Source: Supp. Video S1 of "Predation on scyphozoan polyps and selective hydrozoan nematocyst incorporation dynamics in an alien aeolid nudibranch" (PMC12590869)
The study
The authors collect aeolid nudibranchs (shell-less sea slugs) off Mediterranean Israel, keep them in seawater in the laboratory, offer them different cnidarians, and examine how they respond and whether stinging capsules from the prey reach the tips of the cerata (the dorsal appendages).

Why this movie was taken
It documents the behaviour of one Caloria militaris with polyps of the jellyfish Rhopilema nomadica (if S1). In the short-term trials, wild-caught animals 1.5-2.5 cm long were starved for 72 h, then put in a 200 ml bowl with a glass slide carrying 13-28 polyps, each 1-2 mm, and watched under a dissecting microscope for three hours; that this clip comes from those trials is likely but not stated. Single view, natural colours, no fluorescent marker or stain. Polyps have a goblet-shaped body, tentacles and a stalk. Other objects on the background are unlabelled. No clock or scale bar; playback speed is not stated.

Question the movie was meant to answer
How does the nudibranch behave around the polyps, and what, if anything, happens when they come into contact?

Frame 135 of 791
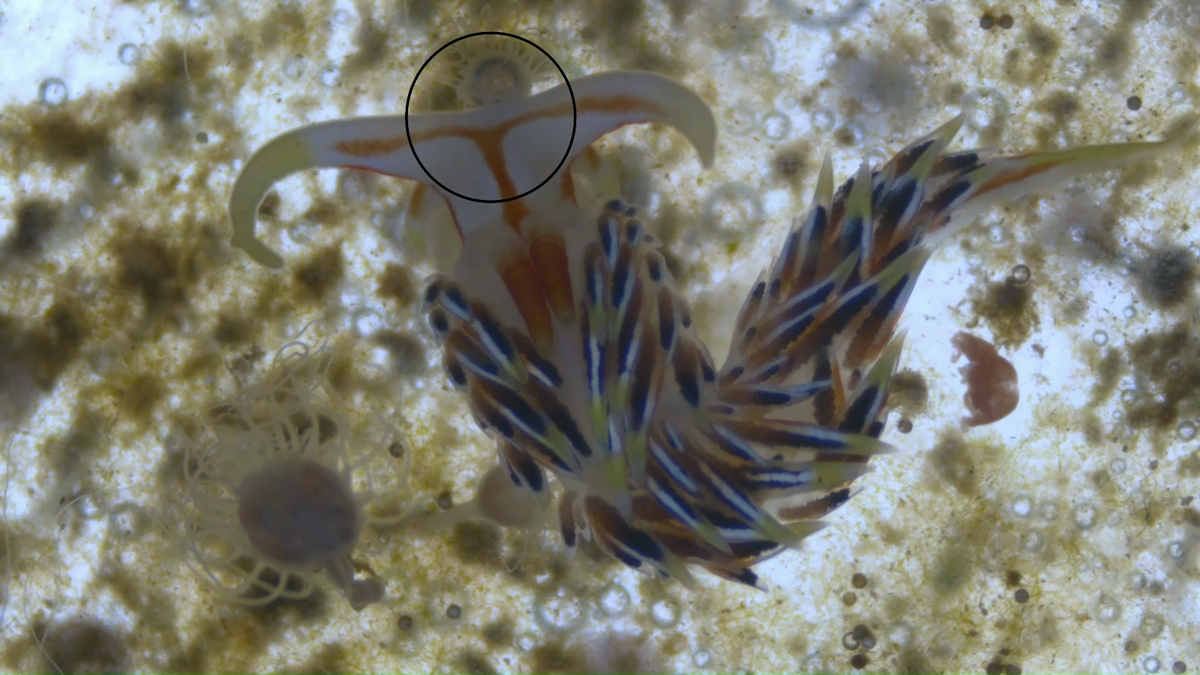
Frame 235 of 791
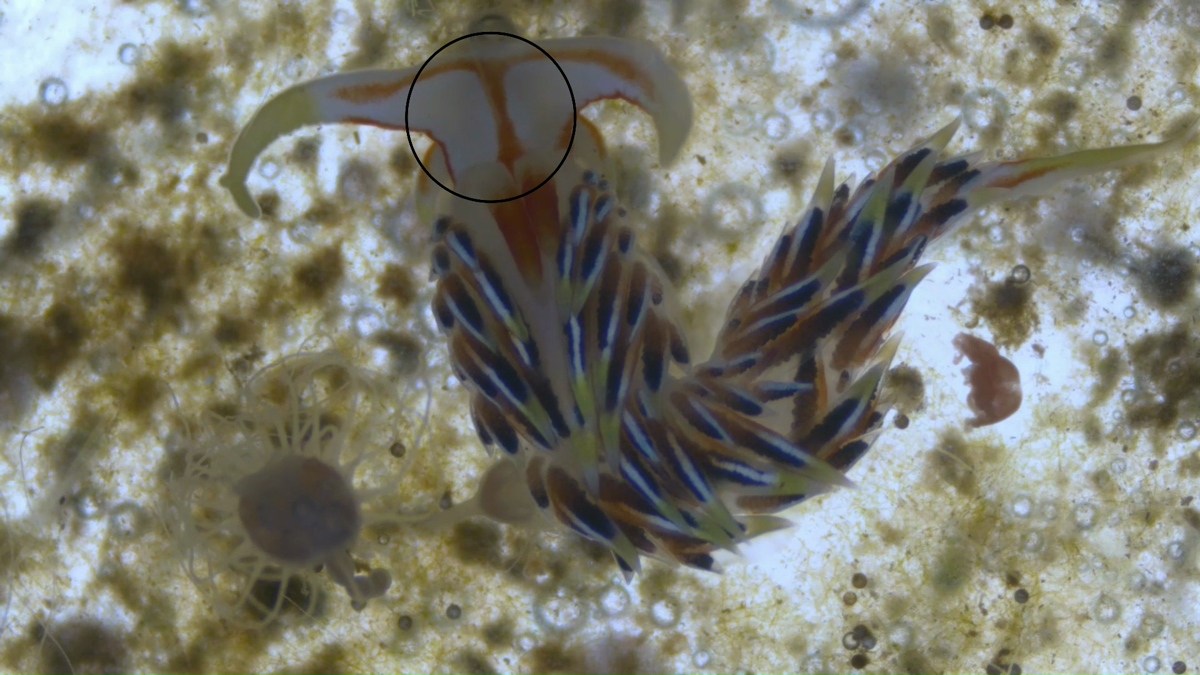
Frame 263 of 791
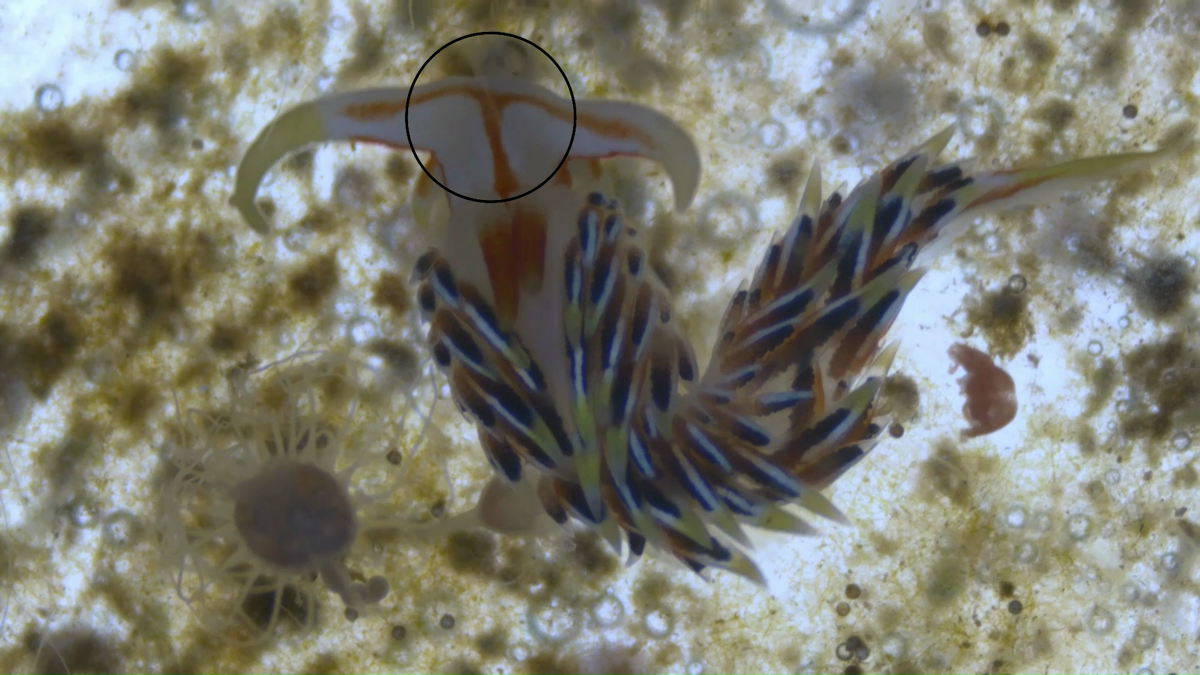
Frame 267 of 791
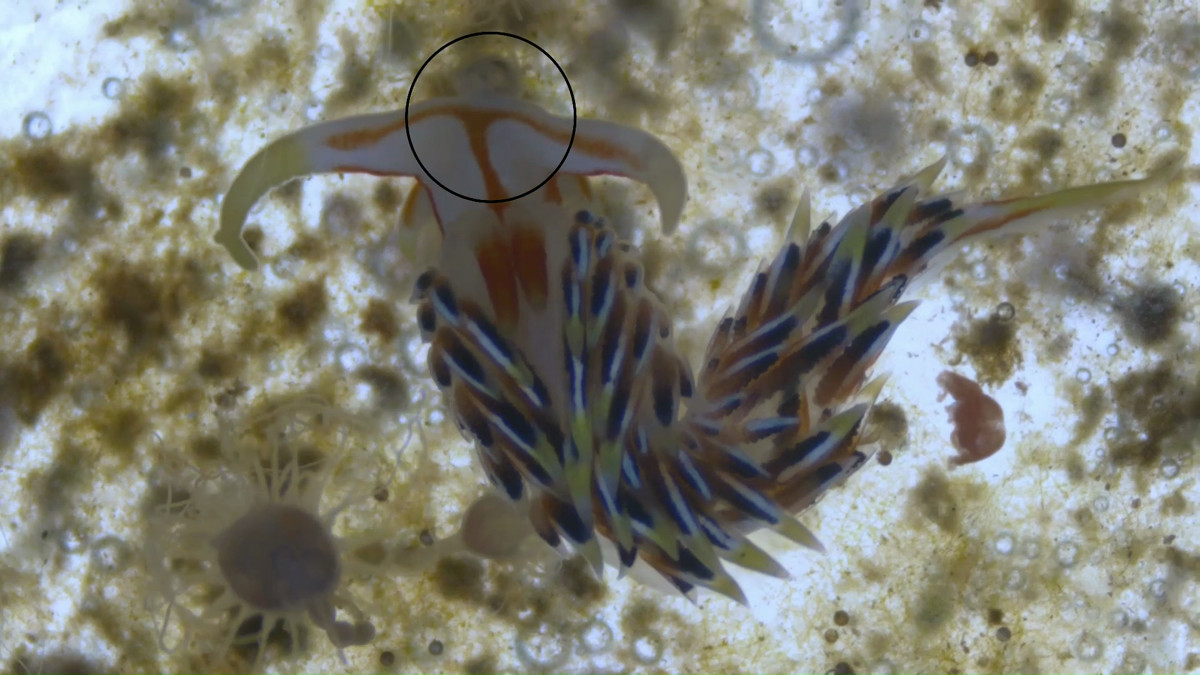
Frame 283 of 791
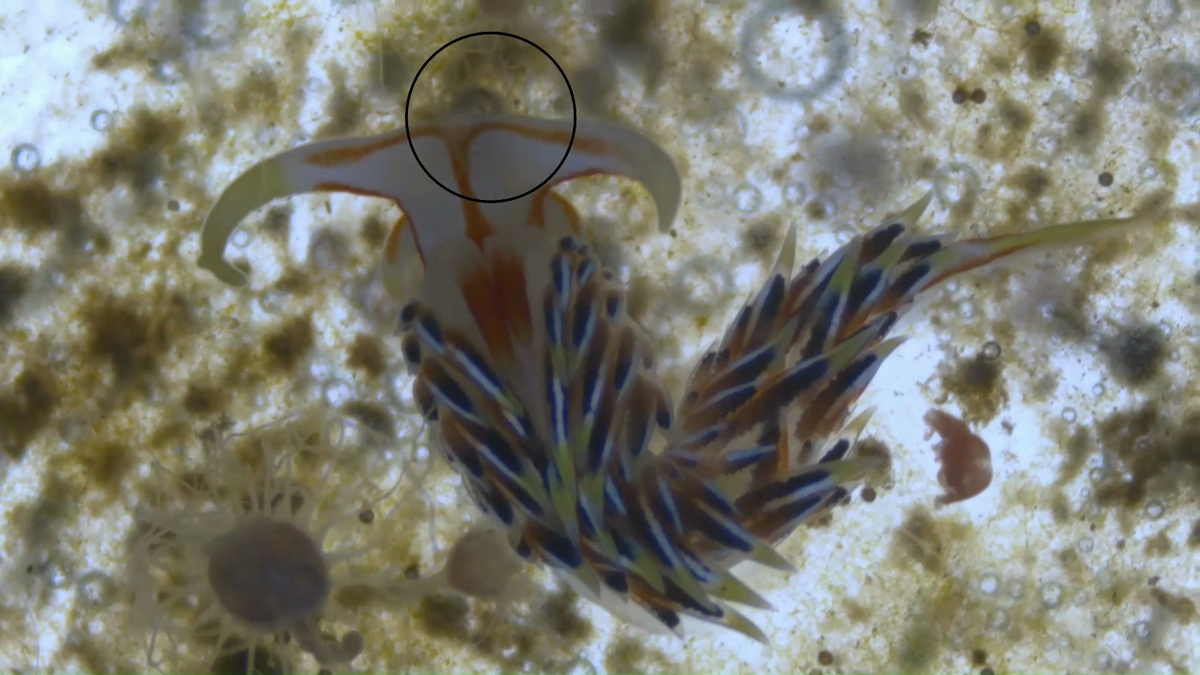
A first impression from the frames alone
The attacked polyp keeps its crown open through long handling. Frames: the polyp is overlapped, covered, uncovered and dragged, yet its tentacles are still spread whenever the crown can be seen, up to about frame 519. Established knowledge: scyphozoan polyps commonly contract when strongly touched. Inference: slug mucus or secretions may suppress the contraction and discharge responses, contact may have been gentle until late, or the polyp was already unresponsive. A brief contraction while it was covered (about 204-263) cannot be excluded.

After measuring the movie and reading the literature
Jellyfish polyp's tentacles stay out while being eaten
In one film, a jellyfish polyp's tentacles are still out whenever they can be seen while a sea slug handles and finally swallows it, but why is untested, and a gas bubble held in or under the crown could by itself be propping the polyp open.

No film in this paper touches a polyp with a clean probe, so whether the slug quiets its prey cannot be tested here. What can be tested is whether the polyp's tentacles stay out.

A sea slug, Caloria militaris, meets a jellyfish polyp, works at it for several hundred frames and swallows it. Wherever the polyp's free edge can be seen, separate tentacles stand out from it, from frame 47 to about 171 and from 339 to about 517. After subtracting a later, crown-free background, bright tentacle signal close to the polyp exceeds all 56 control frames in 54 of 69 kept frames at 381-517. The 15 failures matter: in the 381-405 group the difference is mostly dark, and the crown there rests on the enlarged pictures. The signal falls away at 525-535 as the crown is pulled in. The crown is mostly hidden at 187-255 and blurred or hidden at 263-317, so a full contraction there cannot be ruled out.

By eye the tentacles look short and curled at 385-403 and longer at 475-509. I first took this as measured shortening and recovery. Splitting the signal by sign went against that: far bright signal exceeds control in only 0 of 26 and 3 of 26 frames in the two periods. The change of shape is therefore seen but not measured, and a sluggish or dying polyp is less firmly excluded.

Two facts change the reading. The round centre of the crown is a gas bubble: tentacles cross it, it turns sharp when tissue is drawn away at 523-541, and it ends on the slug's head. It could hold the crown open. And the prey is probably Cassiopea andromeda, since the supplement lists S2 as that species and this is file 2.

The simplest account is that the slug takes the polyp from its lower side and the crown goes in last. The polyp overlies the head margin early and the lip bulges against its lower edge at 403-429. The mouth is never seen, so this is inference.

In supplementary 1, tentacles are out again after 3 of 3 overlaps by the slug, some stubby, with no bubble seen. Supplementary 3 shows no extended tentacles even before contact.

The paper reports nearly 30 minutes to swallow the first Cassiopea polyp and mentions discharge-inhibiting mucus, but the passages read do not describe the crown. The known mucus effect concerns stinging capsules, not contraction. I put the mucus reading at about 6 %.

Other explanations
1. Gas bubble props the crown open or makes this polyp abnormal (about 22 % as main cause). For: it spans most of the disc and emerges intact. Against: no bubble seen in supplementary 1; the inner ring seems to narrow and widen, though that fit is only suggestive. 
2. Slug mucus or secretion suppresses contraction (about 6 %). For: nudibranch mucus is reported to inhibit discharge of stinging capsules (cited). Against: discharge is not contraction; nothing in the film shows mucus; no control touch. 
3. Polyp already dead or unresponsive (about 8 %). For: movement of the tentacles could be passive, and active re-extension was not upheld by measurement. Against: by eye the tentacles curl and straighten. 
4. Full contraction while hidden (187-255 or 263-317) that reversed (about 9 %). Not excluded; few tentacles are resolved at 263-275. 
5. Tentacles of a second polyp behind: rejected, because the crown moves with the bubble and vanishes when swallowed while threads higher up remain.

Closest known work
Nearest: PMC12590869 (source, opened): same film and long swallowing of Cassiopea. Left as new: only the posture of the crown, in one polyp plus one in supplementary 1. 
PMC11829568 (opened, keyword passages): cites Greenwood et al. 2004 for nudibranch mucus inhibiting nematocyst discharge from anemone tentacles; same predator-secretion idea, but capsule discharge, not contraction. Greenwood itself was not found in the search and not read. 
PMC12057695 (opened, keyword passages): Berghia preying on Exaiptasia in groups; no prey-crown posture in the passages read. 
PMC10808518 (opened, keyword passages): Cassiopea xamachana polyp has oral-disc and tentacle muscle, so crown movement is anatomically possible; no predator test. 
PMC9670572 (opened, keyword passages): cnidosac structure; not about prey response.

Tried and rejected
Withdrawn after the signed test: the claim, based on unsigned difference, that crown reach grows from about 50-56 px to 70-80 px; the far signal is mainly dark. Hough circle fit of the bubble failed on many frames; an upper-arc fit was used only where the overlay looked right. A colour threshold for polyp size in supplementary 3 picked up almost nothing. A top-hat count of tentacles in supplementary 1 was confounded by the slug's edge; only crops were used. No clock is given, so durations are in frames; a cut or time-lapse cannot be ruled out.

